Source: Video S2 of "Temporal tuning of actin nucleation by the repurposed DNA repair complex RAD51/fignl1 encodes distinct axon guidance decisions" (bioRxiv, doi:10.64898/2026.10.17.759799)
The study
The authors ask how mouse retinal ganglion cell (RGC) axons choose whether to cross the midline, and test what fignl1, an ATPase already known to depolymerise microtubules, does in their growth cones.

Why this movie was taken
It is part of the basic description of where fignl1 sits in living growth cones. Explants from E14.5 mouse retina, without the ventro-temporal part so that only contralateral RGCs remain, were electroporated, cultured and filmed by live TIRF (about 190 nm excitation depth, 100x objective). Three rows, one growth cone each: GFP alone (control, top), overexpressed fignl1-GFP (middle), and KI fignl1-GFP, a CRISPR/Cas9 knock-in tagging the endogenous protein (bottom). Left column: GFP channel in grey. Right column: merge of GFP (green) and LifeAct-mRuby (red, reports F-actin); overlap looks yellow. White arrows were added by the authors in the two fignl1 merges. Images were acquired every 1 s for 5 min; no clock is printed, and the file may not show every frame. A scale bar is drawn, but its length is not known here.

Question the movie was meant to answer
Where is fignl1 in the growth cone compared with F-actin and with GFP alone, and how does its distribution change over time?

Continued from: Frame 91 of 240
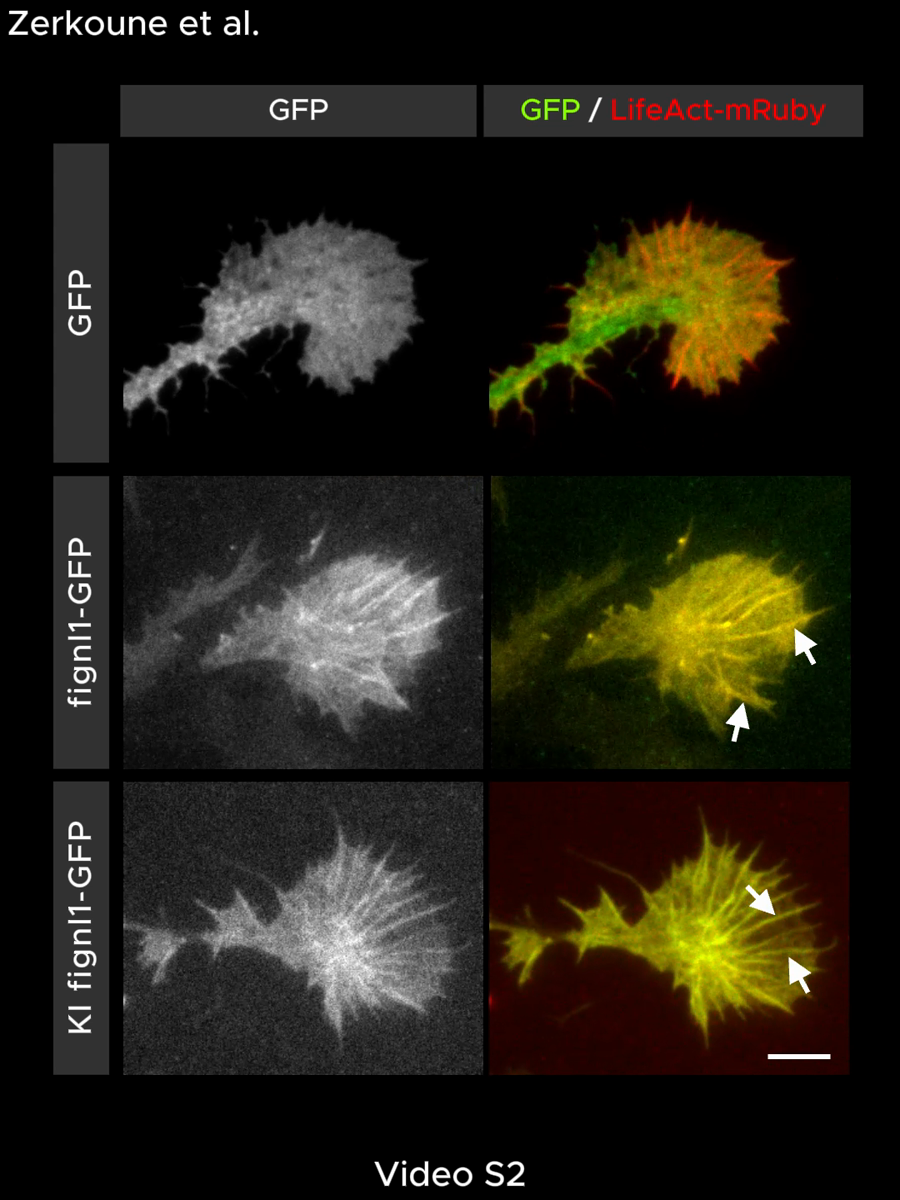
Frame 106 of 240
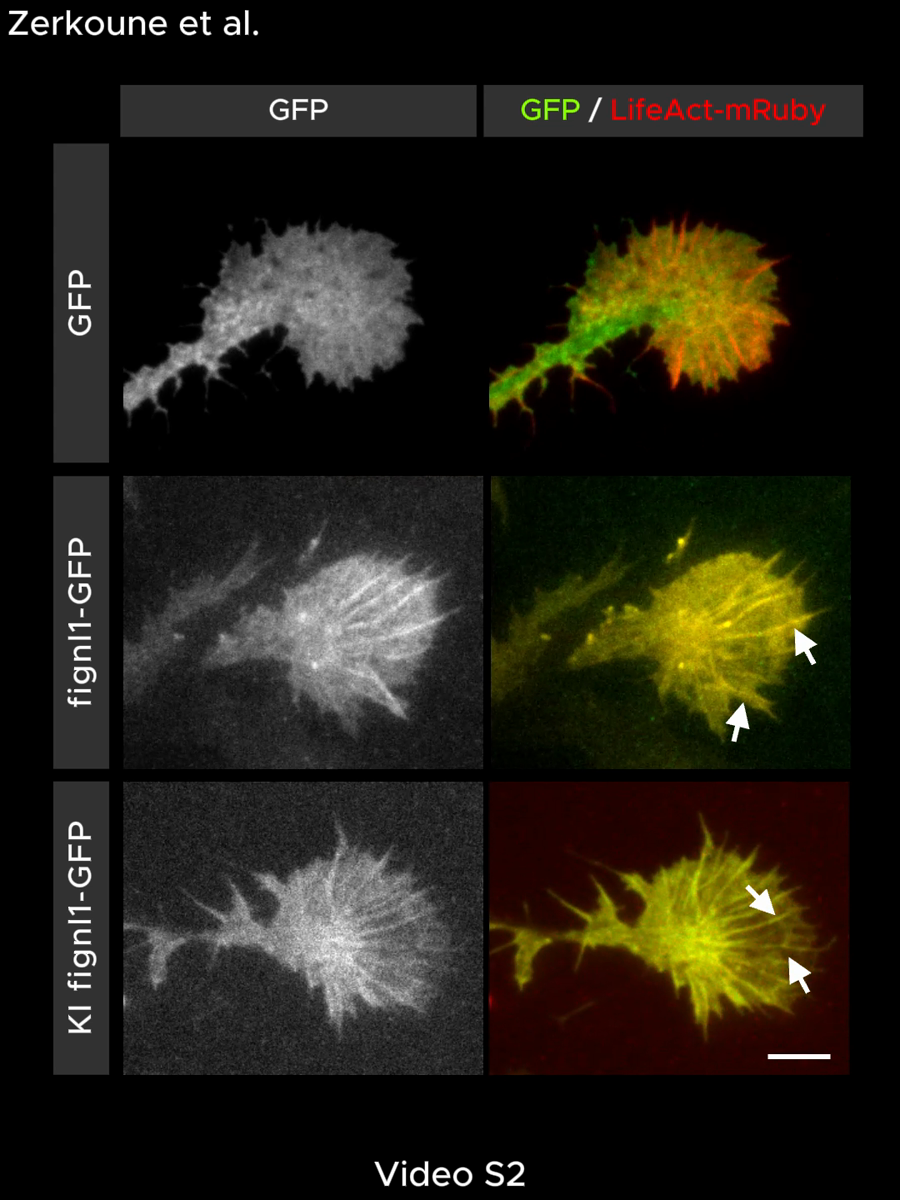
The knock-in growth cone is shifting actin-based protrusion between regions, and this second pass of the earlier interval shows the order. The axon's side fan first keeps its several tips, then its web drains to a forked stalk. Meanwhile the leading edge keeps a dim veil, and fignl1 and LifeAct in the forward fan thin gradually as the dense network recedes toward the core. Closer to the growth cone, the web sharpens into spikes, but the waist I described as narrowing now partly refills at the fan's rear margin, so any local tension there was brief. Fignl1 stays in the surviving spikes with LifeAct, which fits a pool carried by the actin scaffold, though replay adds no independent support.

In the overexpressing cone, the still unmatched merge keeps its labelled filopodium at the upper arrow, while at the lower arrow the old thick rib has moved in and only finer ribs ending in a short forked tip remain. Filopodia can therefore stay out while the material along their ribs keeps flowing. The control's edge scallops around stout LifeAct bundles, without matching GFP ribs.

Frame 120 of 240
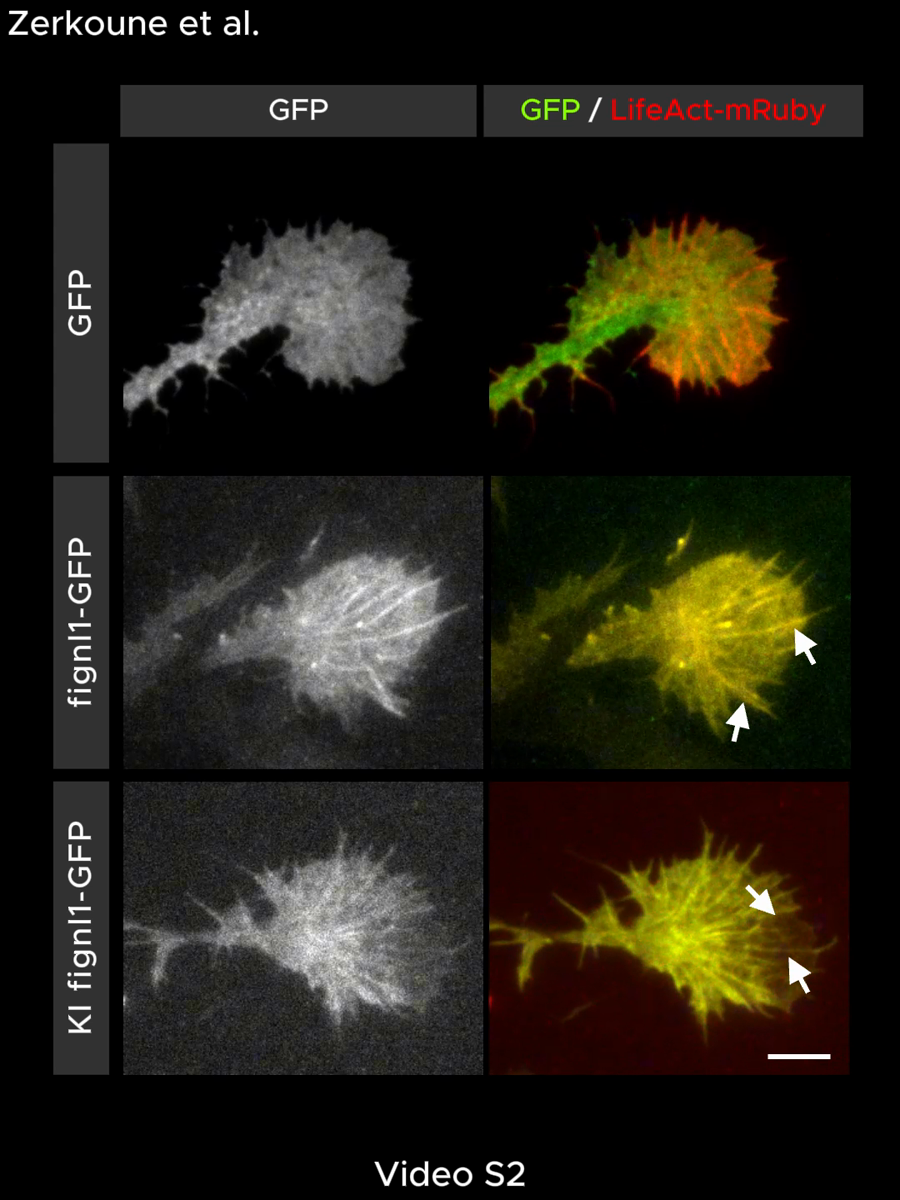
The knock-in growth cone is clearing its leading periphery while keeping a dense core, and this second pass shows that the loss is progressive. The outer fan near the arrows loses fignl1 and LifeAct together over several pictures, leaving a faint sheet edged by a curved filopodium, while remaining features on the ribs go on sliding toward the core. Meanwhile the flank builds several fine spikes as its longest filopodium shortens. Loss beside continued assembly and visible rearward movement fits flow outpacing dense assembly at this part of the edge better than uniform bleaching, although disassembly or lifting from the TIRF field could add to it.

The overexpressing cone's merge, still out of step with its GFP view, keeps the rib at the upper arrow, and finer ribs at the lower arrow line up again into a straight track from the core to the forked tip. A fixed punctum near the core, present in this cone from the first frame, keeps its contrast in both channels and could be a compact actin focus or a vesicle. The control's LifeAct bundles sharpen again along its lower flank without GFP ribs.

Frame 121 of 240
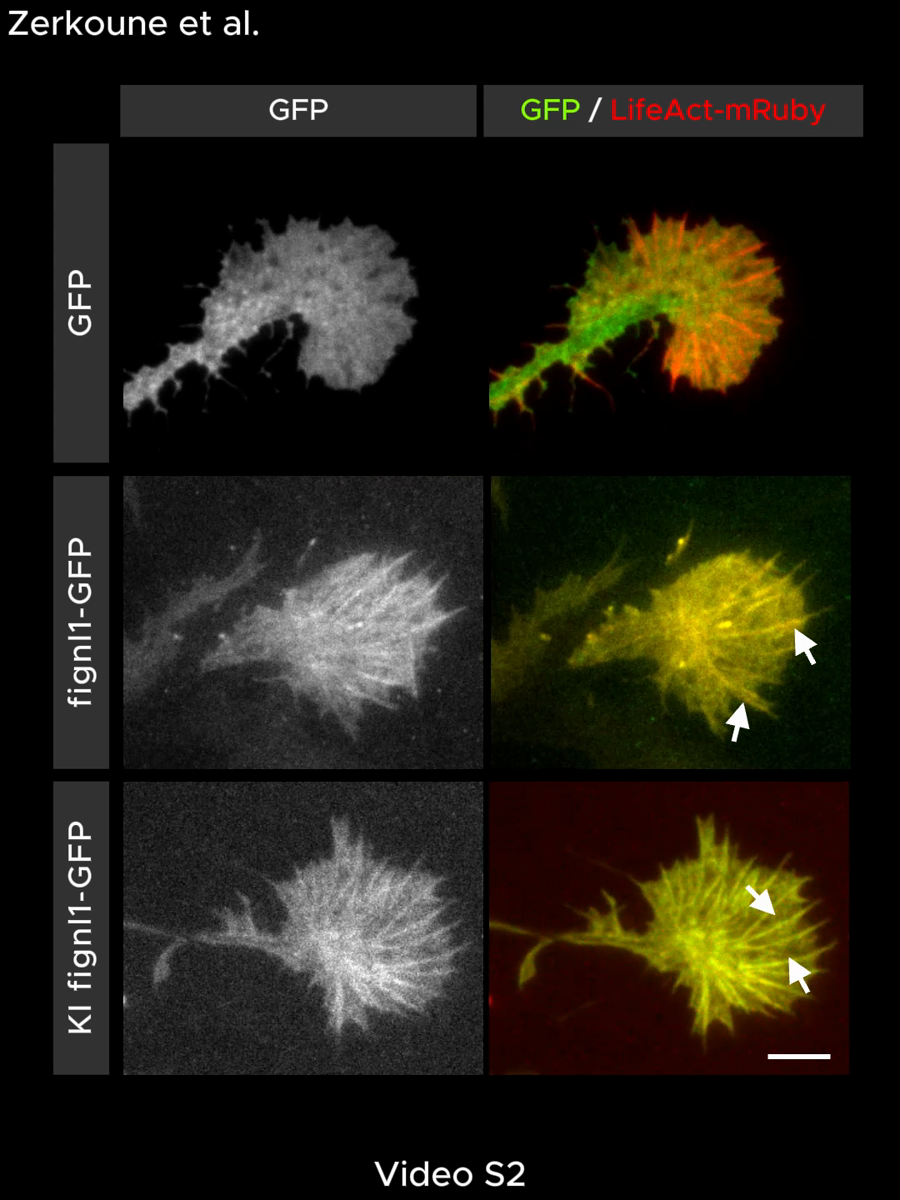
The control and knock-in growth cones do not respond here; their sequences restart a second time. Between adjacent frames the knock-in's faint leading sheet becomes rib-filled again, its side fork returns to a hooked branch, and its blunt protrusion reappears. That is far too abrupt for actin assembly, and it matches the jump at frame 61, so what follows in these views should be replay.

Only the overexpressing cone's merge continues smoothly, with its upper-arrow rib, lower spikes and bright central puncta essentially unchanged, while its GFP view resets. That continuity shows that the inward passage of the old lower rib was a real change in the cell. Before frame 61 the two views of this cone matched picture for picture, so they run at one rate, and the merge now covers two GFP passes. If it spans at most five minutes, each frame represents at most about 2.5 s on average and a pass of this cone at most 2.5 minutes. The control's GFP again lacks ribs, but replay adds no new test.

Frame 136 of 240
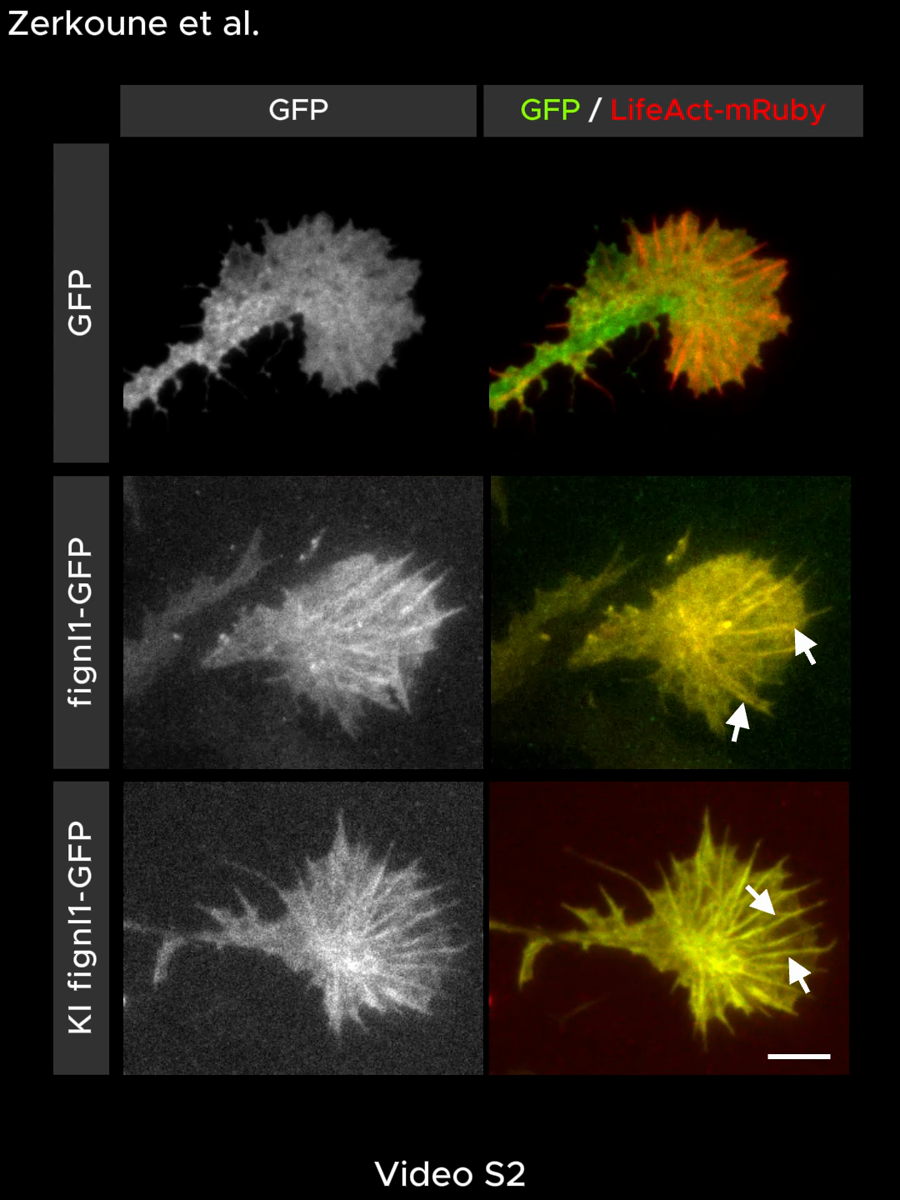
The overexpressing growth cone's merge, the only view still running on, keeps its outline while its actin scaffold turns over inside it. Features on the ribs still move toward the core in fignl1 and LifeAct together, but at about three quarters of the early speed. A second rib sharpens beside the one at the upper arrow, and a thin, straight rib again runs to the short spikes at the lower arrow, so loss there has given way to renewal. The bright punctum near the core does not move at all while labelled material flows past it, so it is more likely an anchored focus or a tethered vesicle. A second fixed punctum closer to the axon dims to roughly half and stays in place.

In this cone's replayed GFP view, the web beside the lower rib opens as a small dark gap between ribs near the margin. The veil may therefore thin, or lift out of the TIRF field, before its edge fully retracts, which qualifies my earlier reading of simple rearward pulling. Knock-in and control repeat their opening remodelling and add no independent evidence.

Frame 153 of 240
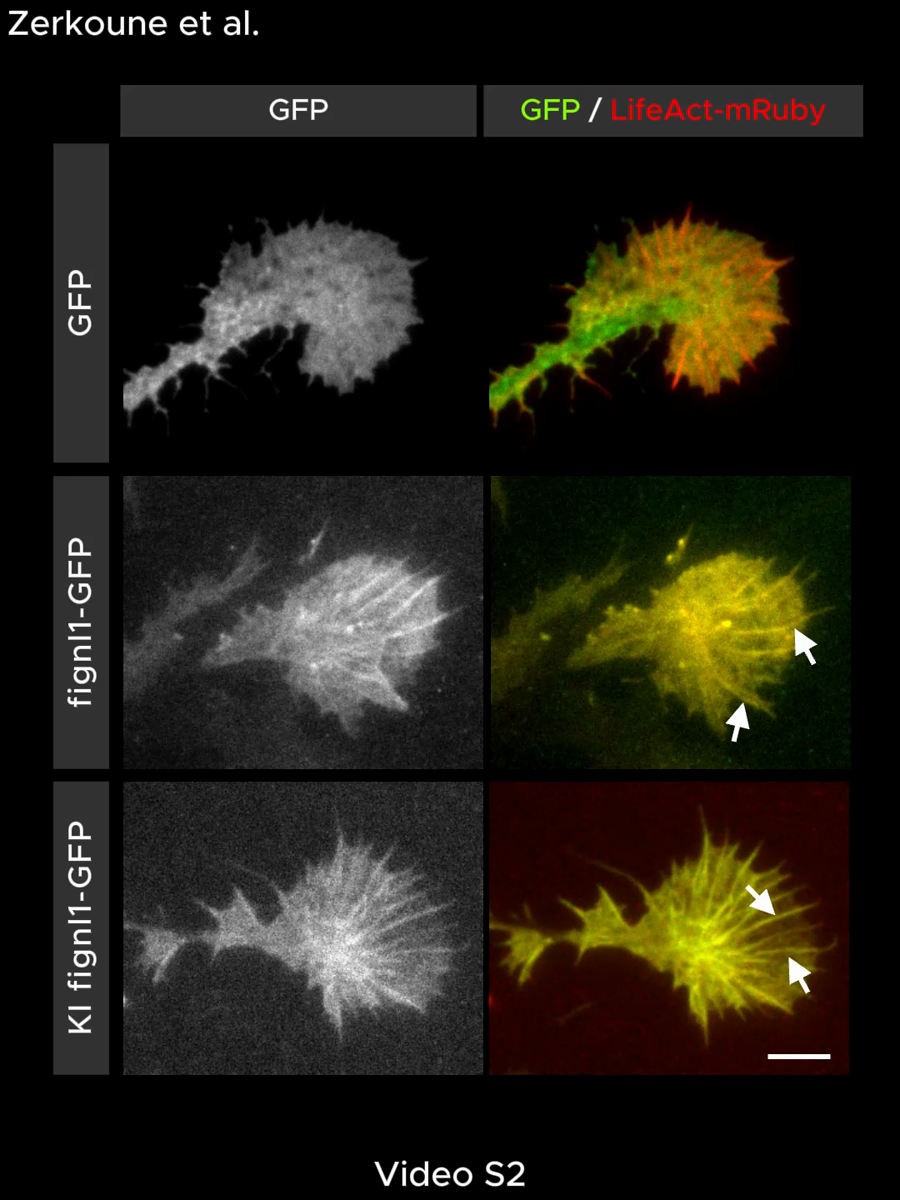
The overexpressing growth cone's merge, still running ahead of its replayed GFP view, renews its bundles within a stable outline. The new rib beside the upper arrow becomes as strong as its neighbour, so two parallel ribs rich in fignl1 and LifeAct now run toward the margin. The upper filopodium stays out, but the nearby rib no longer lines up with it, so a filopodium and the inner part of its bundle can shift apart. Flow continues past the central punctum, which again stays put, favouring an anchored structure over cargo swept back by actin.

The knock-in's third pass adds detail on how the axon webs form. The side branch forks and fills into a small fan early in the interval, then mostly keeps that form. The web nearer the growth cone remodels more slowly, from several small spikes into fewer, larger points joined by concave edges. Such arcs suggest membrane under tension held out by actin-supported, perhaps adherent, tips. Fignl1 and LifeAct outline both webs throughout. In the overexpressing cone's GFP view, the gap beside the lower rib closes as ribs converge and veil refills it. As replay, these sequences and the rib-free control GFP add no independent support.

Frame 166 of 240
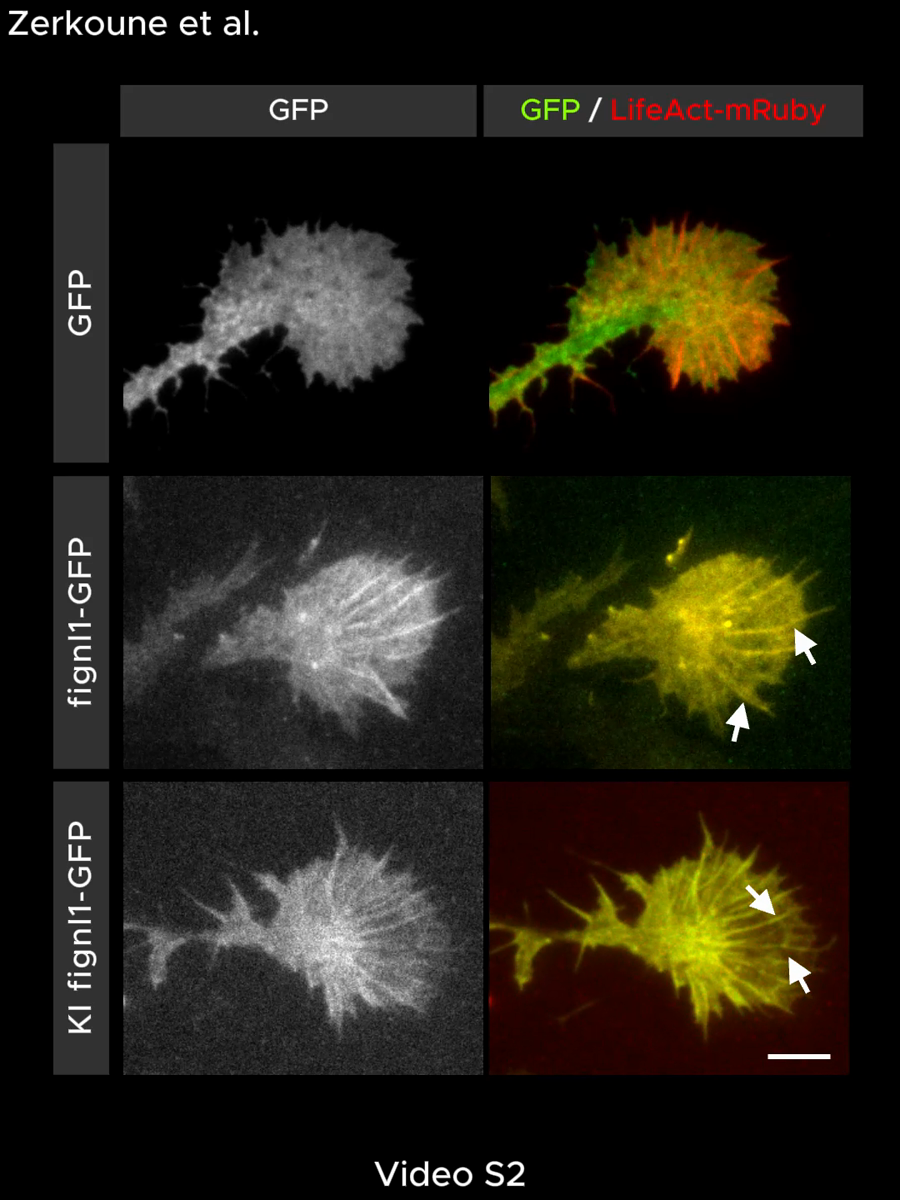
The knock-in axon dismantles its webs but keeps its spikes, and this third pass shows the two are separable. The side fan loses its tips steadily, narrowing to a forked stalk as the axon segment beside it becomes a thin strand. In the neighbouring web, the edge sinks inward while its rearmost spike lengthens, so bundle extension can continue as the sheet withdraws. The long, fine filopodium at the fan's rear margin does the reverse: it shortens while its base broadens, probably because its tip disassembles or is pulled back as membrane and branched actin gather at its root. Fignl1 and LifeAct remain together in each structure, consistent with fignl1 sharing the actin scaffold rather than marking only growing or shrinking bundles.

In the overexpressing cone, the unmatched merge keeps its upper filopodium, lower spikes and central punctum, and its pair of parallel ribs remains strong in both signals as material still slides inward along the fan. Persistence of these ribs therefore reflects continuous replacement rather than a static structure. Its replayed GFP view and the rib-free control add no new evidence.

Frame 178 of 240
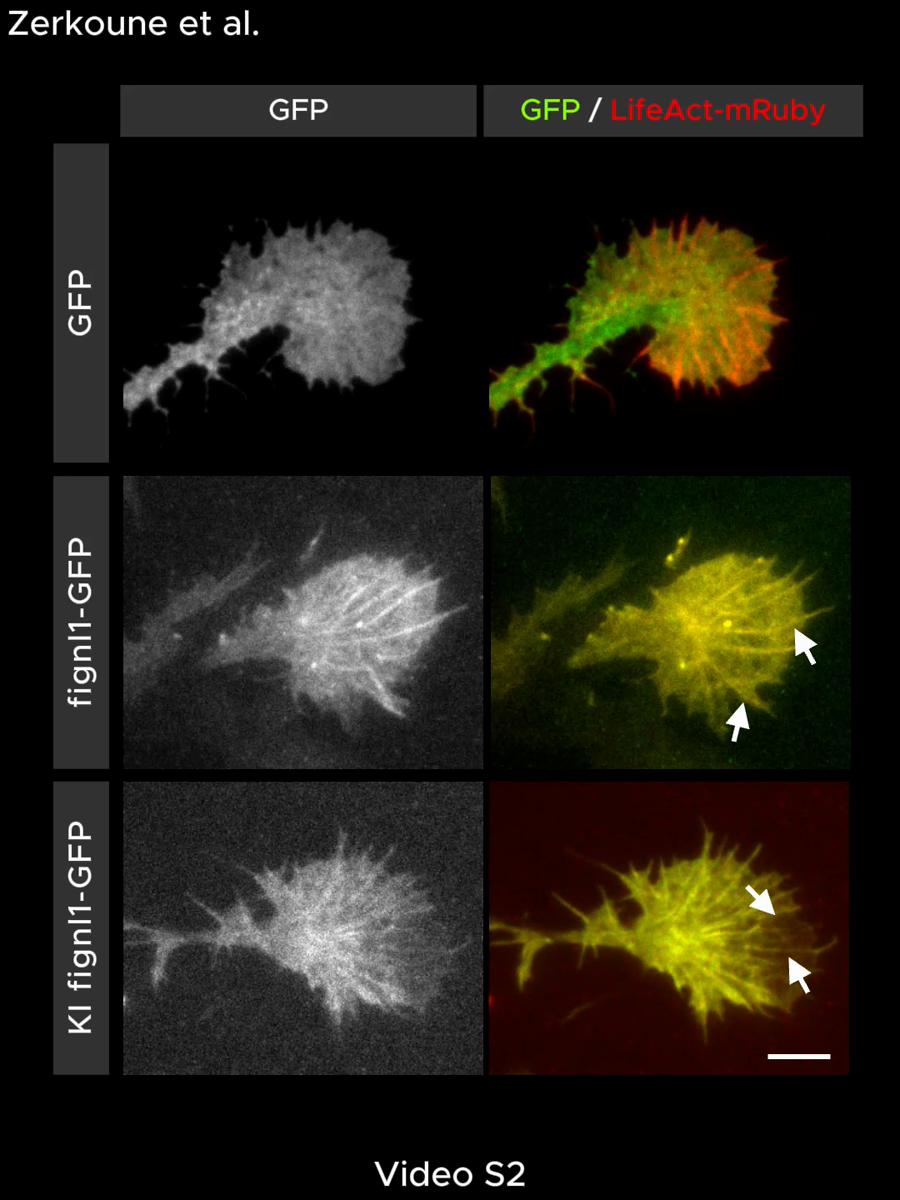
The knock-in growth cone again loses fignl1 and LifeAct from its leading fan while its core stays dense, and as replay this adds no independent support. The overexpressing cone's merge, still unbroken, keeps its two parallel ribs, and the one at the upper arrow comes back toward the base of the filopodium. Its central punctum stays in place as before. The same spot is bright in the first frame of the GFP view and never leaves, so it predates the film rather than forming in it, and its shape and contrast only fluctuate as ribs pass over it. The second, axon-side punctum, which had dimmed, brightens again at the same site. Fixed spots that flicker while actin flows past suggest adhesions or tethered vesicles moving slightly in the TIRF field, not cargo on the ribs.

In that cone's replayed GFP view, the upper filopodium and its fignl1 rib lengthen. In the control, a LifeAct-rich spike extends near the neck with little GFP, as expected where cytoplasmic volume is small, so fignl1's filopodial signal is unlikely to be simple filling.

